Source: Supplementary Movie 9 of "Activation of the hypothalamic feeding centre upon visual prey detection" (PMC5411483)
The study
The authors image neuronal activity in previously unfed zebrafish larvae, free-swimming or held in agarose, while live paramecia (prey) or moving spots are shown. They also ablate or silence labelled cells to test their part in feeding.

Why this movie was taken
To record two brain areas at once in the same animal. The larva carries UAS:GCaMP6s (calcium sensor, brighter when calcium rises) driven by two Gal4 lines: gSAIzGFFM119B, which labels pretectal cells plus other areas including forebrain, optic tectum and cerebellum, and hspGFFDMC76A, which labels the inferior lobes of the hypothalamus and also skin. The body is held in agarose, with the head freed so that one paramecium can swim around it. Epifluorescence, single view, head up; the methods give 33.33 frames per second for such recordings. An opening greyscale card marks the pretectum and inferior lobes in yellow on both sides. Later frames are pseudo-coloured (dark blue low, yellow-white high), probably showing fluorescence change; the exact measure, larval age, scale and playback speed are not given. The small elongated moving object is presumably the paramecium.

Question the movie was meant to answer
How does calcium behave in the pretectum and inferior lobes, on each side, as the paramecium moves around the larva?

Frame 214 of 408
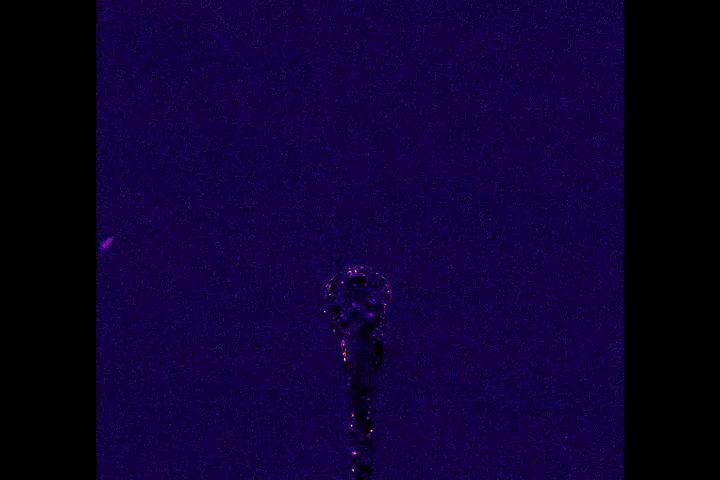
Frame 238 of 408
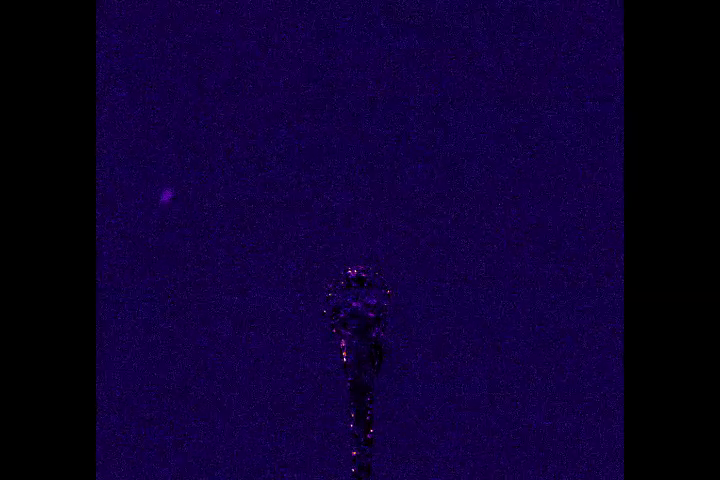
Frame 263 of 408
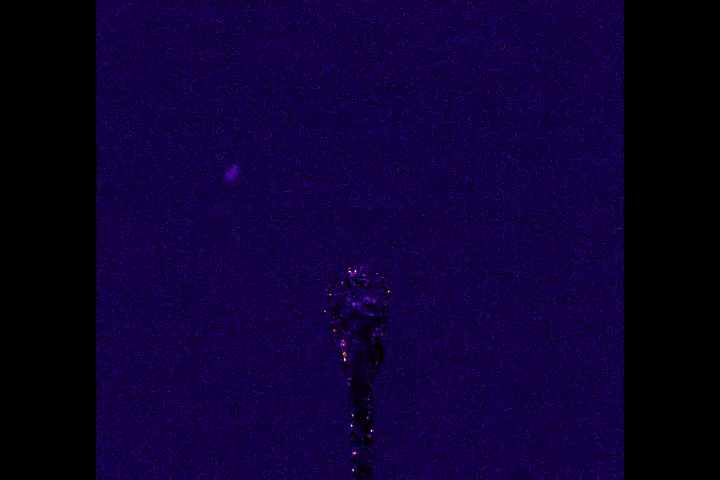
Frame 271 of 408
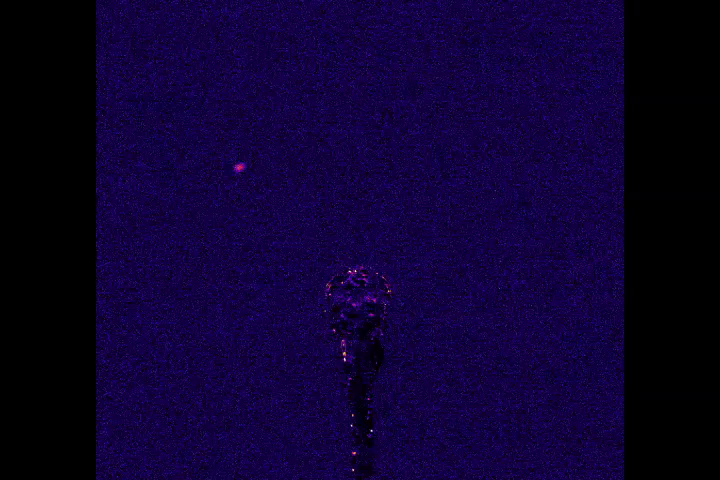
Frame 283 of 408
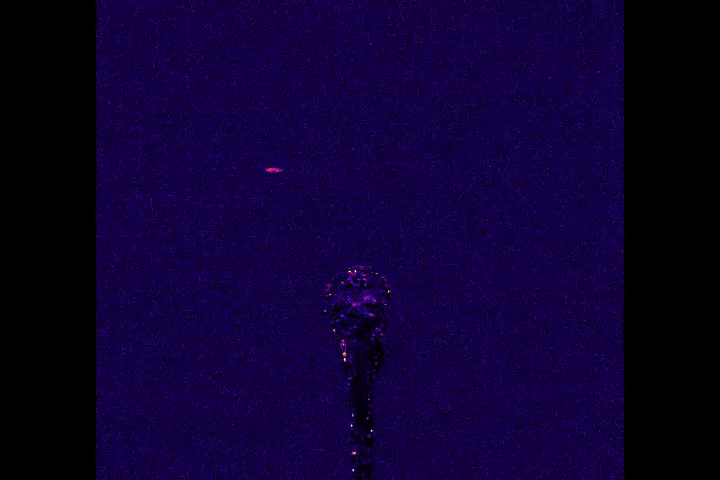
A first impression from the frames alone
Pretectum and lobes switch on abruptly and bilaterally, while the tectum ramps up slowly on one side. Frames: the broad far-side patch strengthens gradually from about 203-205 to 303 as the paramecium approaches. The four compact pretectal and lobe spots stay near baseline until about 309-310, are obvious by 322 and strongest around 331-349. Inference: the tectum may report prey in a graded, one-sided way, while the pretectum-lobe pathway behaves more like a thresholded, two-sided switch, as a decision or hunting-state signal would. A steep sensor response to smoothly growing firing, or a narrow frontal receptive field, could look the same. There is only one event.

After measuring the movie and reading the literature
Feeding centres jump as prey passes in front
In one held baby zebrafish watching one paramecium, a patch opposite the prey lights up early, and two feeding-related brain areas then jump together on both sides as the prey passes straight ahead; this is better explained by a known preference for prey in front than by an all-or-none decision to hunt, although one pass cannot settle it.

One larva held in agarose watches one paramecium enter from its left, pass in front and leave to the right. The first reader saw a slow one-sided tectal ramp, then an abrupt two-sided switch in pretectum and inferior lobes, and inferred a decision-like threshold. The tests that could decide this, raw traces over many passes and eye tracking, cannot be run on these files.

The jump is real. In this pass, 4 of 4 regions bend upward at frames 308-309 and complete 90% of the rise by 326-328, while background and trunk stay flat and no region is clipped. Both lobes were nearly silent before. The pretectum was not: the right side had reached 26% of its peak and the left 9%, though light from the neighbouring patch may add to the right.

The far-side patch does start about 100 frames earlier, but it rises in two stages and dips as prey nears. Activity spreads forward and inward, and the left mirror patch becomes strong after prey crosses right. That fits a tectal map, as others describe; the tissue's identity is inferred.

At the jump the prey was at -2 degrees, straight ahead. In the paper's pooled data, both pretectal sides have their tallest response just beside 0 degrees and the left lobe steps up at 0. The authors describe a limited frontal response area and bilateral activation. Frontal preference is therefore my best explanation, at about 60%.

Several measurements limit it. Joint onset at the midline was seen in 1 of 6 events. The 5 events in Movies 4 and 5 began elsewhere: 4 with prey within about 45 degrees of ahead, and 1 small right-only rise with prey far to the side. The pooled right lobe responds from about -50 degrees and dips near 0, yet here it was silent until the midline.

An all-or-none pretectal switch is not supported: Movie 4 has one gradual and one staggered pass, and Movie 5 has unequal, sometimes one-sided events. One Movie 5 event is fast and two-sided, so five events do not exclude it. Eye convergence is only weakened: no cerebellar step appears, but the same measurement missed half of a known one in Movie 4, and the eye rims show a small bump at 303-308. Tectal lead recurred in 1 of 5 events.

The source paper, the nearest I opened, reports the frontal bilateral response and the correlation, without Movie 9 traces. What remains new is small: one pass in which lobes stayed silent while the pretectum was weakly active. Its mechanism is untested.

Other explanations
1. Thresholded two-sided decision or hunting switch (about 12%). For: kinks within about one frame in 4 of 4 regions; 2 of 2 lobes near-silent before; one fast two-sided jump in Movie 5. Against: Movie 4 pass 1 climbs over tens of frames and pass 2 is staggered; Movie 5 amplitudes are unequal (right-only +3%; left +11% with right +5%; then both); RP climbs about 90 frames before the step; the authors report responses without eye convergence. Five events are too few to exclude it.
2. Eye convergence or motor signal (about 12%). For: the Movie 4 panel shows a cerebellar jump with convergence, larger pretectal signals with convergence are reported, and both eye-rim measures have a small bump at 303-308 (left 11.4, right 15.4). Against: no cerebellar step at 310-330 and no rise in edge motion. This negative is weak: the same kind of measurement in Movie 4 found the known cerebellar jump on the left only (+3-4%) and nothing on the right, and the Movie 9 cerebellar traces wander by about 5 units.
3. Smooth firing made steep by the sensor or by uncalibrated colour (about 13%). GCaMP6s nonlinearity is established knowledge. Untested; can coexist with the best explanation.
4. Motion, encoding or clipping artefact (about 3%). Against: checks.
Separate doubt on the patch: it may be preglomerular or pretectal tissue; these are labelled nearby.

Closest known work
Nearest: PMC5411483 (source, opened). Same movie, same bilateral frontal pretectum-lobe response and correlation. Left as new: only the order of onsets in one pass, and lobes silent while the pretectum was already weakly active.
PMC6783268 (opened, passages): Antinucci 2019; pretectal cells recruited at hunting initiation with little visual response. Same decision idea; different cells, two-photon, eye convergence measured; lobes not covered in the passages read.
PMC7550190 (opened, passages): Forster 2020; anterior tectum for frontal and posterior tectum for peripheral objects. Fits the early patch; lobes not covered in the passages read.
PMC7561350 (opened, passages): Oldfield 2020; live prey, retinotopic maps in visual areas (abstract); no inferior-lobe result in the passages read.
PMC4386024 and PMC6884480 (abstracts only): tectal assemblies linked to hunting responses; commissural intertectal neurons.

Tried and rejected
Rejected as cause of the step: encoder refresh, clipping, background drift; nearest approach and peak angular speed, both about 20 frames earlier. Weakened only: motor or eye movement. Rejected as a general rule: midline crossing as the trigger, 0 of 5 other events. Tectal lead elsewhere: 1 of 5 events (Movie 5 last pass: left regions rise from about 545 and 600, left pretectum about 615); in Movie 4 pass 1 the anterior left region rises with the pretectum; in Movie 4 pass 2 no right tectal rise precedes it. Movie 5 tectal regions also changed with no prey marked (about 400). The Movie 5 number printout was cut off near frame 253, so later values come from the plots.

